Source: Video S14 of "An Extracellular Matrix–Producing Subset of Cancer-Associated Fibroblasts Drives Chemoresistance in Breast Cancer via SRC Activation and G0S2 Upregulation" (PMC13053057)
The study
The authors grow human triple-negative breast cancer cells and primary fibroblasts from patients' breast tumours, alone or together, in 3D collagen gels inside microfluidic "tumor-on-chip" devices, add chemotherapy drugs and film the cells live to follow survival and death.

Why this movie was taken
It is part of a set looking at how the fibroblasts themselves respond to the drugs. It shows one culture of fibroblasts only (no cancer cells), of the extracellular matrix-producing type called ECM-myCAF, from the donor called patient #3, with 2 µM doxorubicin in the medium. Grey is transmitted light; the fibroblasts are not dyed. Green is a caspase-3/7 reporter that marks apoptotic cells. 5× objective, single panel. The printed clock runs from 0 to 70 h (the caption says 72 h); 71 frames, so about 1 h per frame. Scale bar 100 µm.

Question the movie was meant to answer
What happens to these fibroblasts during about three days in doxorubicin: do they live or die, when, and do their shape and movement change?

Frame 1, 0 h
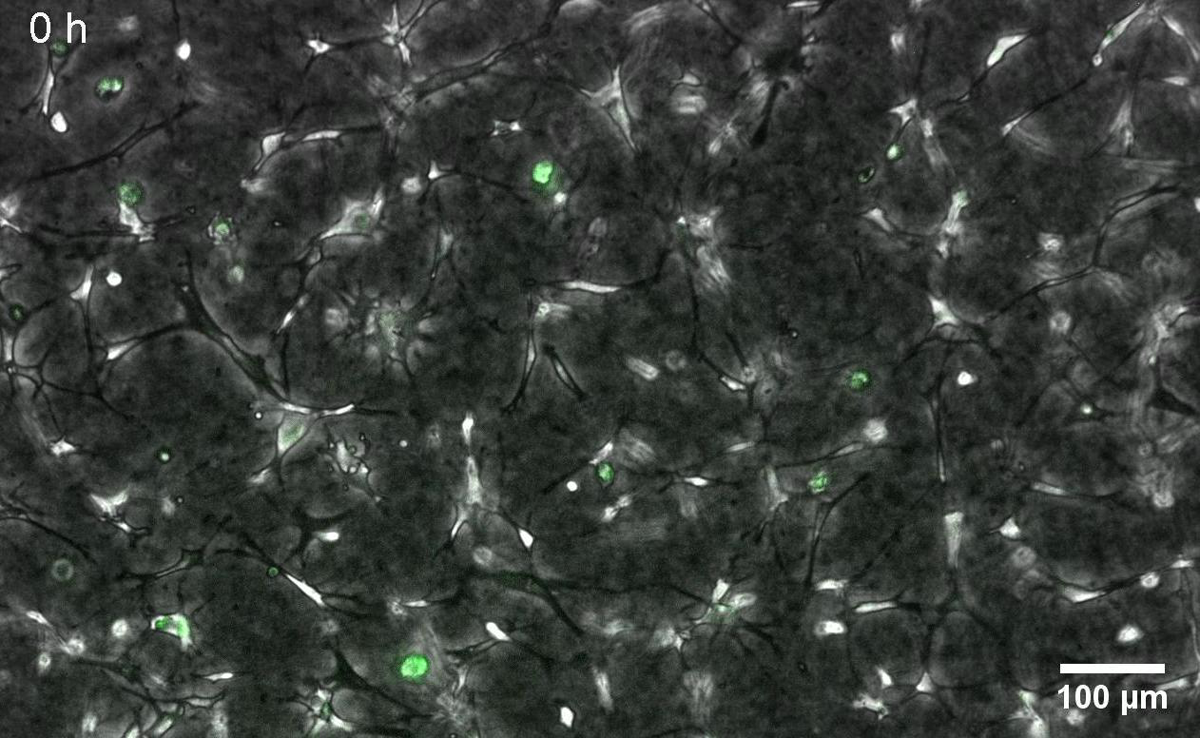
These are patient-derived ECM-myCAFs, contractile, matrix-depositing fibroblasts living within a 3D collagen gel. They normally grip collagen fibres through integrins, pull on them with actomyosin, and explore by extending and retracting long processes. Doxorubicin intercalates into DNA and traps topoisomerase II, leaving double-strand breaks. From other work, the damage response can lead through p53 to caspase activation and apoptosis, or to cell-cycle arrest and senescence, in which fibroblasts survive, often enlarged and flattened. The caspase-3/7 reporter should help separate these outcomes, though a death without those caspases would stay unlabelled.

At the start, most of the fibroblasts look alive and well anchored: spindle-shaped or star-shaped bodies send out long, branched processes, many of which reach neighbouring cells to form a loose network. Bodies at different depths go in and out of focus. A minority, a dozen or more, already carry the reporter, and the strongest signals sit in compact, rounded cells that have lost their processes. With the clock at zero, these deaths probably reflect isolation and embedding rather than the drug. A few spread cells show only faint signal, which could be background. One unlabelled cell is ringed by small round beads, perhaps blebbing or fragmenting. Movement cannot be judged yet.

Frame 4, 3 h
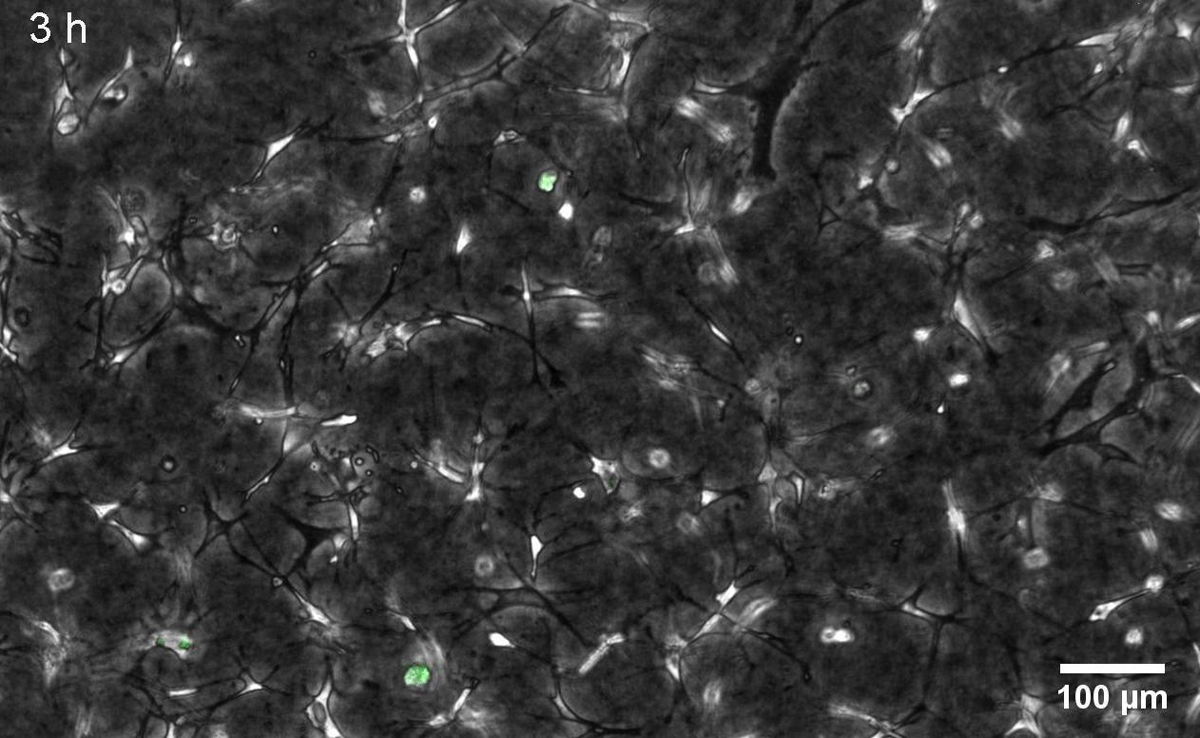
The surviving fibroblasts are highly motile and show no obvious response to doxorubicin yet. From hour to hour they rebuild their processes and shift their bodies through the collagen: beside a horizontal spindle cell near the centre, what appears to be a single neighbour slides its body tens of micrometres and ends up crossing it, still trailing a long process. A broad, dark cell process at the top also lengthens. Such remodelling needs working adhesions and actomyosin, and any DNA damage probably has not had time to disable them.

No clear new caspase-positive cell appears. Instead, labelled cells fall from a dozen or more to about four, the brightest staying rounded and nearly stationary. The weaker ones fade over one to two hours, perhaps because dead cells leak or degrade the reporter, or through bleaching; this is not recovery. A general background haze also disappears after the first frame, so the faint signal in spread cells was probably background. At the beaded site a spread, unlabelled body sends out processes among the beads, so it is more likely a live cell lying in debris than a fragmenting one.

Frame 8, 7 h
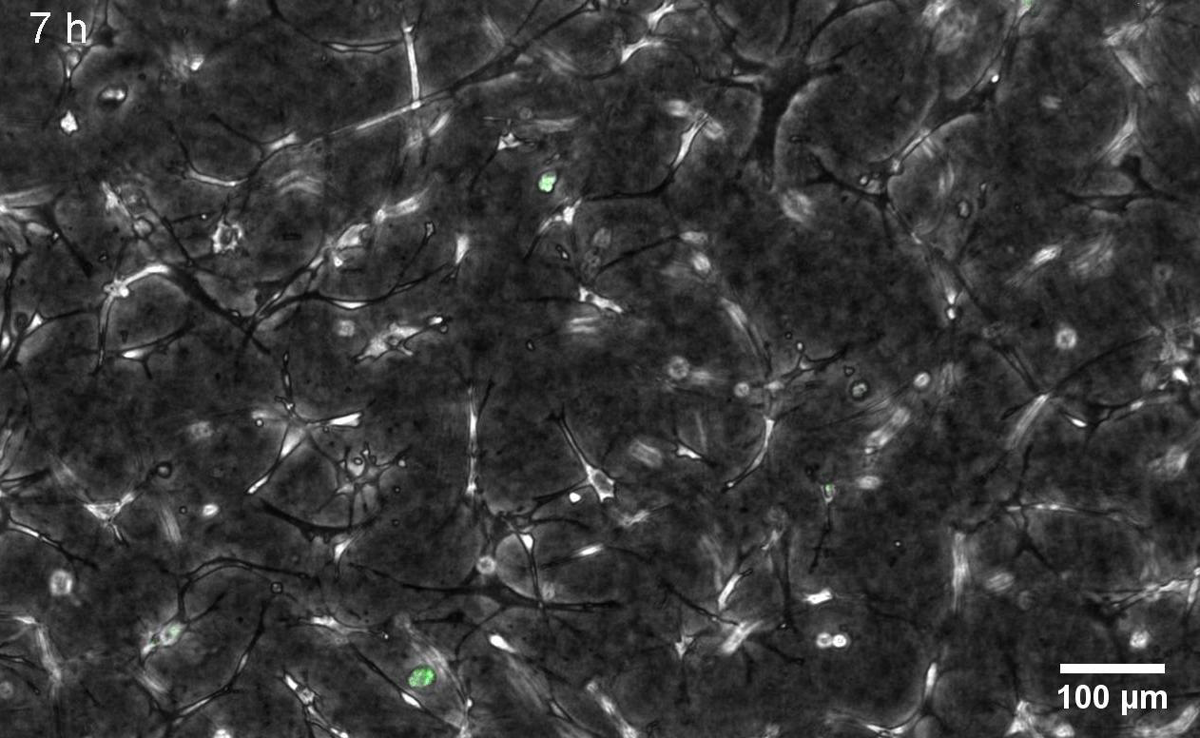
The fibroblast population is still behaving as a living, mobile network at 7 h, with no wave of apoptosis. The cell whose broad, dark process lengthened earlier now shows a thick body with several arms. The crossed pair near the centre has separated, so at least some contacts are transient. Such fast turnover implies that actomyosin and adhesions still work. Doxorubicin may already have damaged DNA, but arrest or senescence would not necessarily stop movement, and neither can be read here.

Caspase reporter remains in the two bright, rounded, stationary cells and a weaker one near the lower left. A small cell right of centre, with a thin process, gains a faint signal only at 7 h: possibly a new apoptosis, but it needs to persist. A spread cell at the centre, which held a faint labelled speck at 3 h, loses that signal and extends a long process, while an outlined oval stays visible in its body. It is alive, and may be holding or have engulfed a body that was already dead, although the oval could be its own nucleus. The beaded site still shows a body with radiating processes.

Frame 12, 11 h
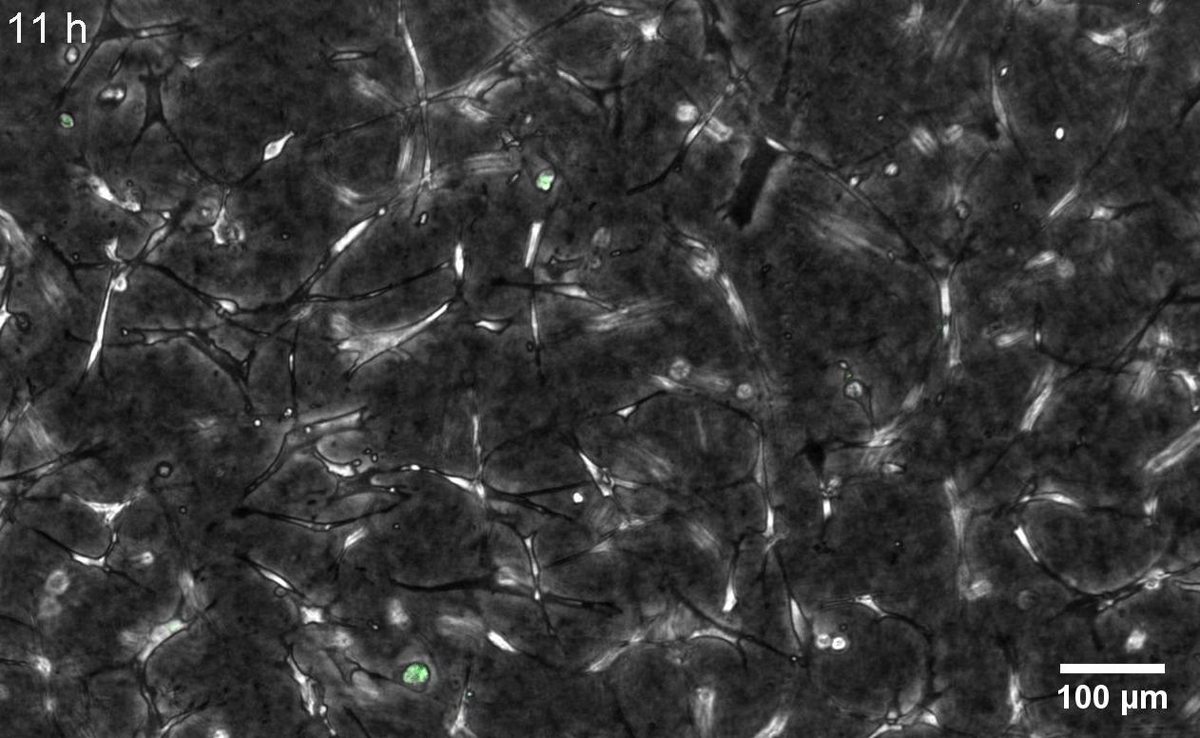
The ECM-myCAFs are still exploring and pulling at full pace at 11 h, and apoptosis remains limited to isolated cells. Left of centre, a compact fibroblast spreads into a fan over four hours and draws out one tapering process until it appears to meet a neighbour. Polarised protrusion, probably actin-driven with new grip on collagen, is therefore still working. The broad-bodied cell near the top lengthens until about 9 h, then becomes a short, blunt block with fewer visible arms; this could be contraction or a move out of focus.

A small, compact cell near the upper left, unlabelled at 7 h, gains caspase-3/7 signal at 10 h and keeps it at 11 h, the best candidate so far for a new apoptosis. A rounded body right of centre becomes faintly positive from 9 h and weakens by 11 h, but it is one of the bodies already labelled at 0 to 1 h. Its return therefore marks an old corpse whose signal rises and falls, perhaps with focus or handling by the living cell that touches it at 9 h. The faint signal I flagged at 7 h vanished within an hour, so it does not support a death. At the beaded site the cell body changes shape while beads persist, favouring a live cell among debris.

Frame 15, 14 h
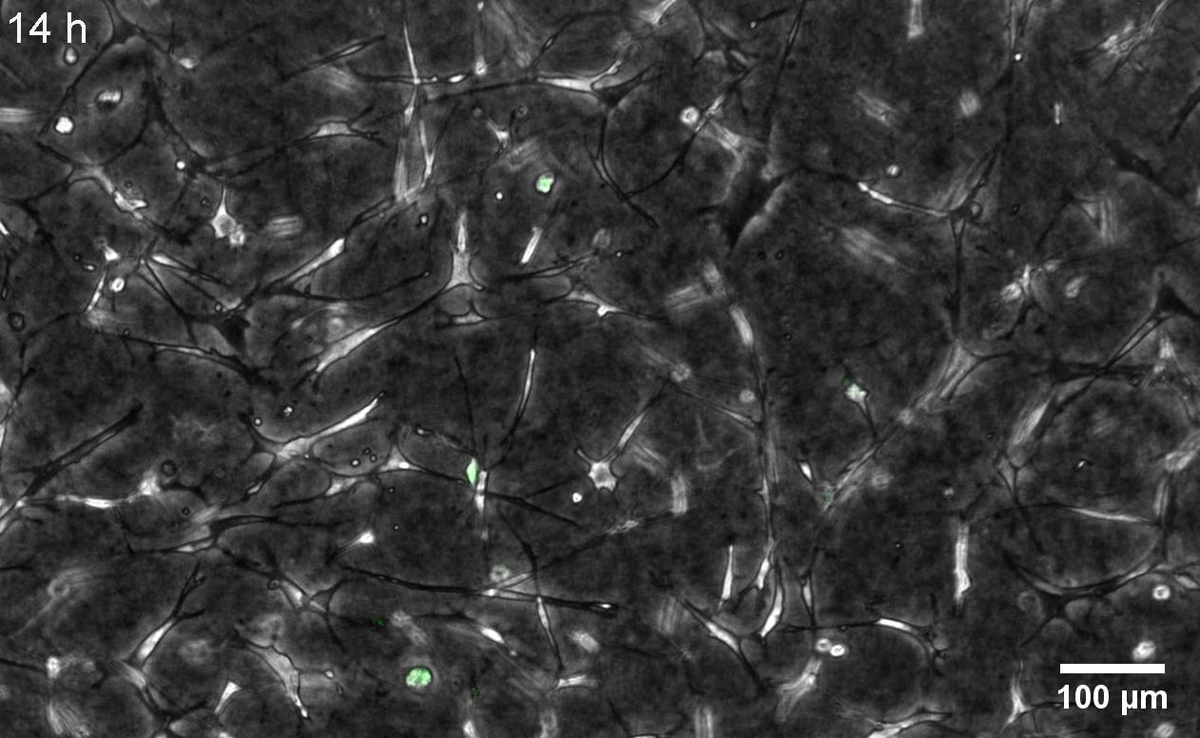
The fibroblast network stays alive and mobile at 14 h, but one cell near the centre has probably entered apoptosis. Its caspase-3/7 signal begins as a faint speck at 12 h, strengthens at 13 h and fills a compact, pointed body at 14 h. It has not rounded up, so caspase activity may be rising before its adhesions are fully dismantled. One isolated death cannot yet be attributed to doxorubicin.

Its neighbours still remodel vigorously: the fan-shaped cell narrows into a long spindle, a three-armed cell on the left stretches out within the last hour, and the blunt cell near the top again shows tapered arms, arguing against a terminal collapse.

The upper-left candidate loses its reporter by 13 h but stays compact, bright and rounded; reporter loss from a dying cell is plausible, though its death is less certain than I suggested. The right-of-centre body shrinks, with faint signal beside it, possibly from fragments. The two older bright cells persist.

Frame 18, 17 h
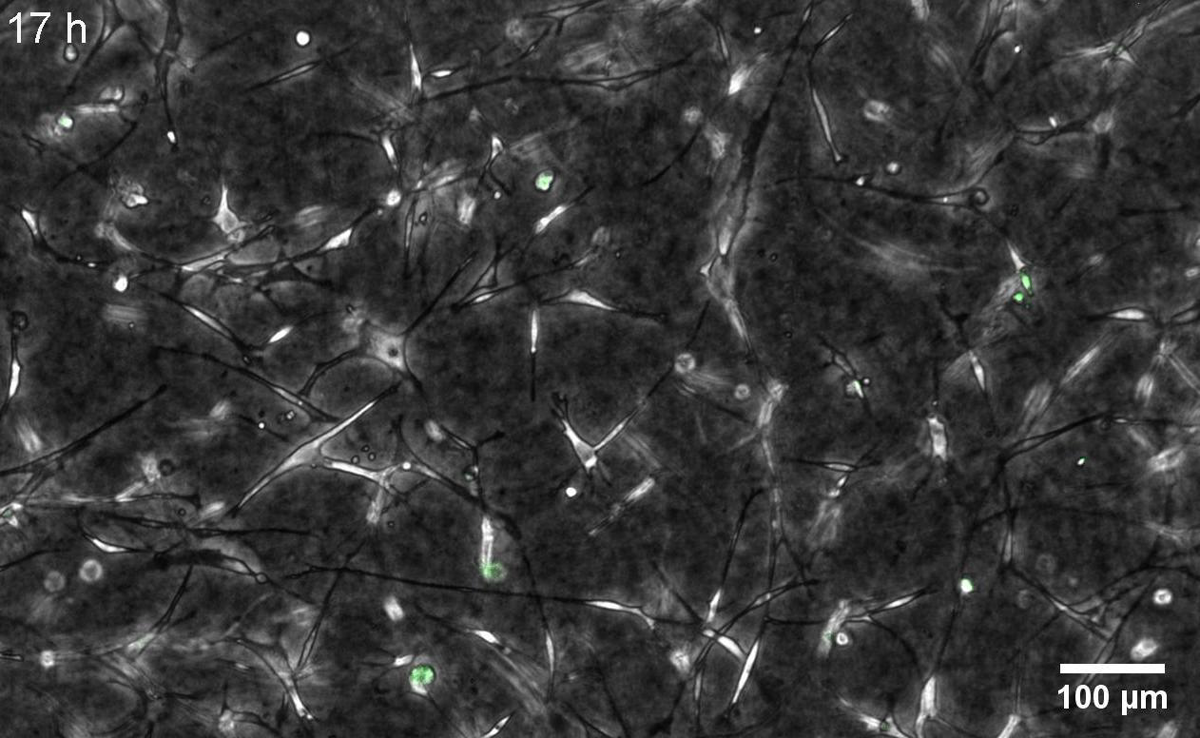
Apoptosis has become more frequent, although most fibroblasts remain alive. The central dying cell runs its course quickly: its pointed, caspase-positive body shrinks into a small rounded remnant by 15 h and is nearly unlabelled by 16 h, consistent with apoptotic condensation and reporter loss. This supports the earlier view that fading does not mean recovery, and that single frames undercount deaths.

New cases follow. On the right, a branched cell becomes faintly positive at 15 h, then breaks into bright, separate pieces. Lower right, a spindle seen at 14 h is replaced by a compact, weakly labelled body, probably the same cell collapsing. A rounded body below the central death peaks at 16 h. At upper left the compact cell that was positive at 10 to 12 h and then lost its signal is labelled again at 16 h, so its reporter flickers in a rounded body that never respreads.

This timing fits DNA-damage signalling reaching caspases in some cells. However, untreated ECM-myCAFs from the same donor, filmed alongside, also gain labelled cells over these hours, so ordinary loss in culture explains it equally well. Survivors still remodel: the dark-bodied cell near the top lengthens again, and left of centre a long spindle apparently shortens into a broad, multi-armed cell.

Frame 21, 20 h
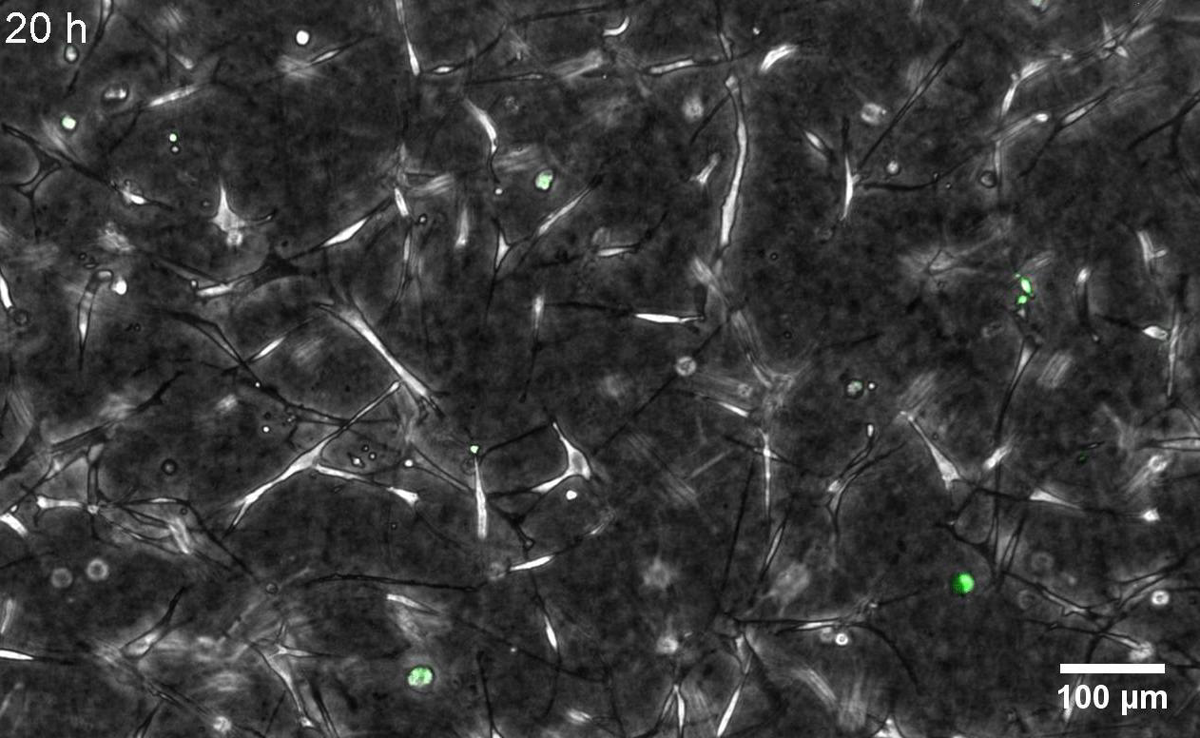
Apoptosis continues cell by cell while most ECM-myCAFs survive and keep reshaping. The compact body at lower right stays small and weakly labelled through 18 h, then its caspase reporter rises sharply at 19 h and fills a larger, rounded body. It had probably collapsed before the reporter peaked, and its swelling and loss of bright refraction in the same hour suggest a failing membrane. By contrast, the rounded body below the central death loses its reporter by 18 h but persists as a pale ghost. At upper left, a small, bright, compact body seen at 17 h separates into two beads by 19 h, at least one of them labelled, perhaps fragments of a dying cell. The fragments on the right remain.

The survivors' adhesion and contractile machinery still works: the central V-shaped cell becomes broad, then three-armed, meeting a neighbouring spindle, and the multi-armed cell left of centre is apparently replaced by a long spindle at 19 h. A faint speck there is gone by 20 h, so it is not evidence of death. There is no sign of general enlargement or slowing that would suggest senescence.

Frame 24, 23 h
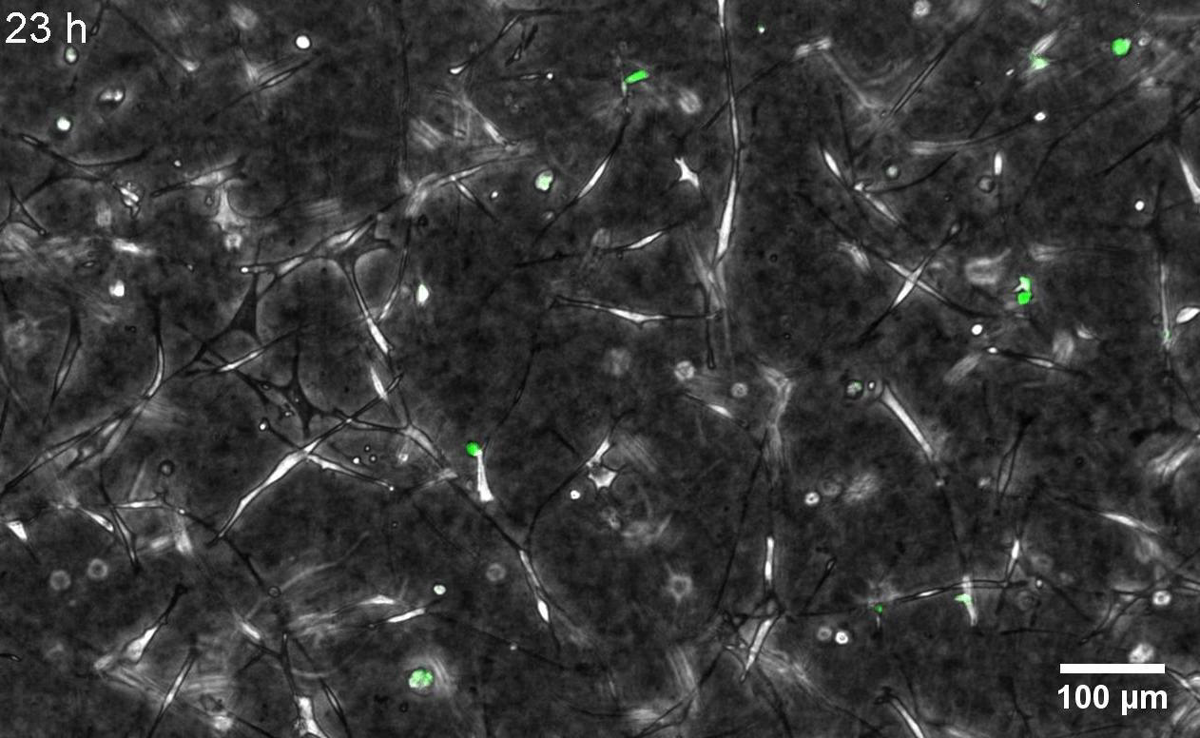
Apoptosis is speeding up slightly but still strikes scattered cells, while most ECM-myCAFs stay spread and motile. Near the top centre, caspase-3/7 signal appears faintly at 21 h, marks separate irregular pieces at 22 h and fills a compact, elongated body at 23 h. At upper right, a cell turns faintly positive at 21 h, is rounded by 22 h and brightens, and a second, compact cell nearby is labelled by 23 h. Cells reaching the caspase threshold at different times after DNA damage would fit, but untreated ECM-myCAFs from this donor show about twice as many labelled bodies at this stage in a companion movie, so the rise cannot be read as a drug effect.

The swollen lower-right cell shrinks within an hour to a small labelled remnant, which living neighbours then reach or cross. The fragments on the right stay bright and draw together, so reporter loss is not always as quick as I implied. A small, compact bead beside the central spindle, barely labelled until then, swells and brightens only at 23 h.

Survivors still remodel: left of centre they form broad, multi-armed junctions, while the central three-armed cell contracts, unlabelled.

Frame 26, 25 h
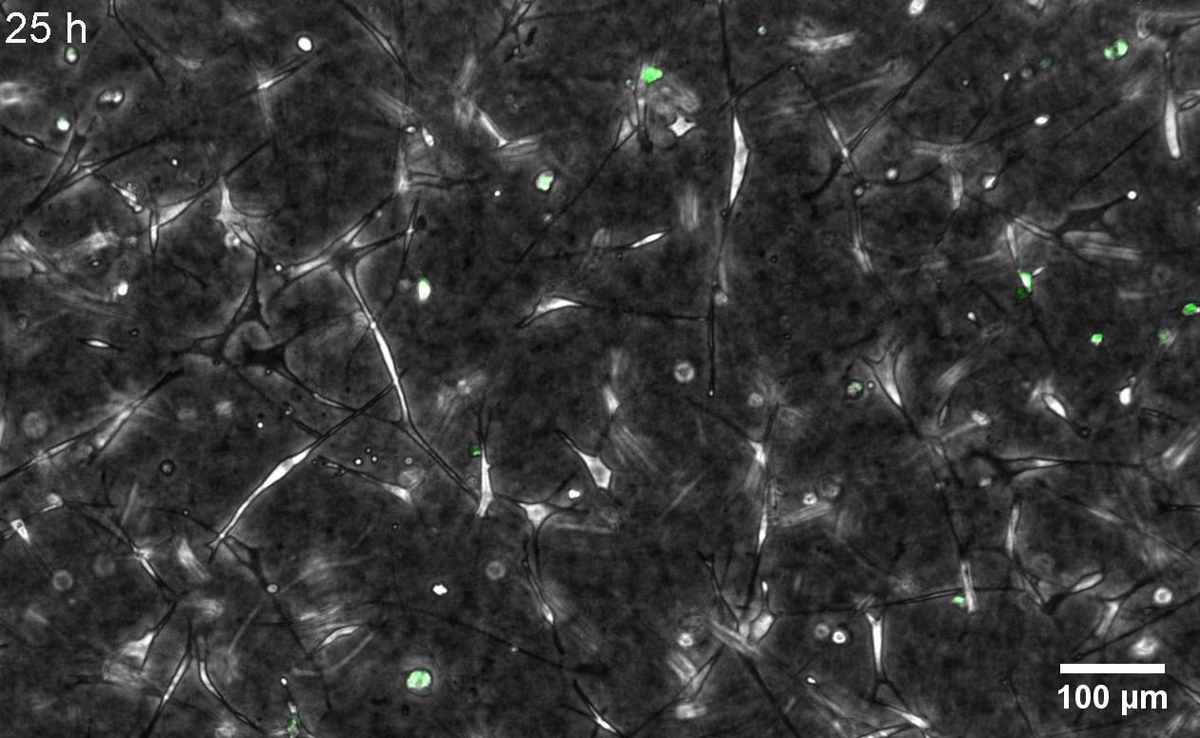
Caspase-3/7 signal is reaching more ECM-myCAFs, and one cell gains it while drawing in. At the lower-left edge, a bright, unlabelled spindle at 22 h shortens by 23 h, carries labelled specks at 24 h and is narrower at 25 h, with the specks at its base and a process still attached. Early apoptotic breakup would fit, but the body is not clearly in pieces, so a living cell holding labelled debris is also possible. Two compact bodies on the right become labelled only at 25 h; they were already small and bright, so collapse preceded the signal.

Earlier deaths advance: the bright upper-right cell stays whole at 24 h, then splits into dimmer pieces, while its labelled neighbour fades almost completely. The bead beside the central spindle dims and shrinks, but the spindle stays unlabelled and spread, so the bead was probably debris from another cell.

Most survivors still move at full pace. A crossed pair right of centre is gone within an hour, a nearby spindle opens into a multi-armed fan, and the contracted central cell spreads again, so its shrinkage was not the start of death. Nothing yet suggests senescent flattening.

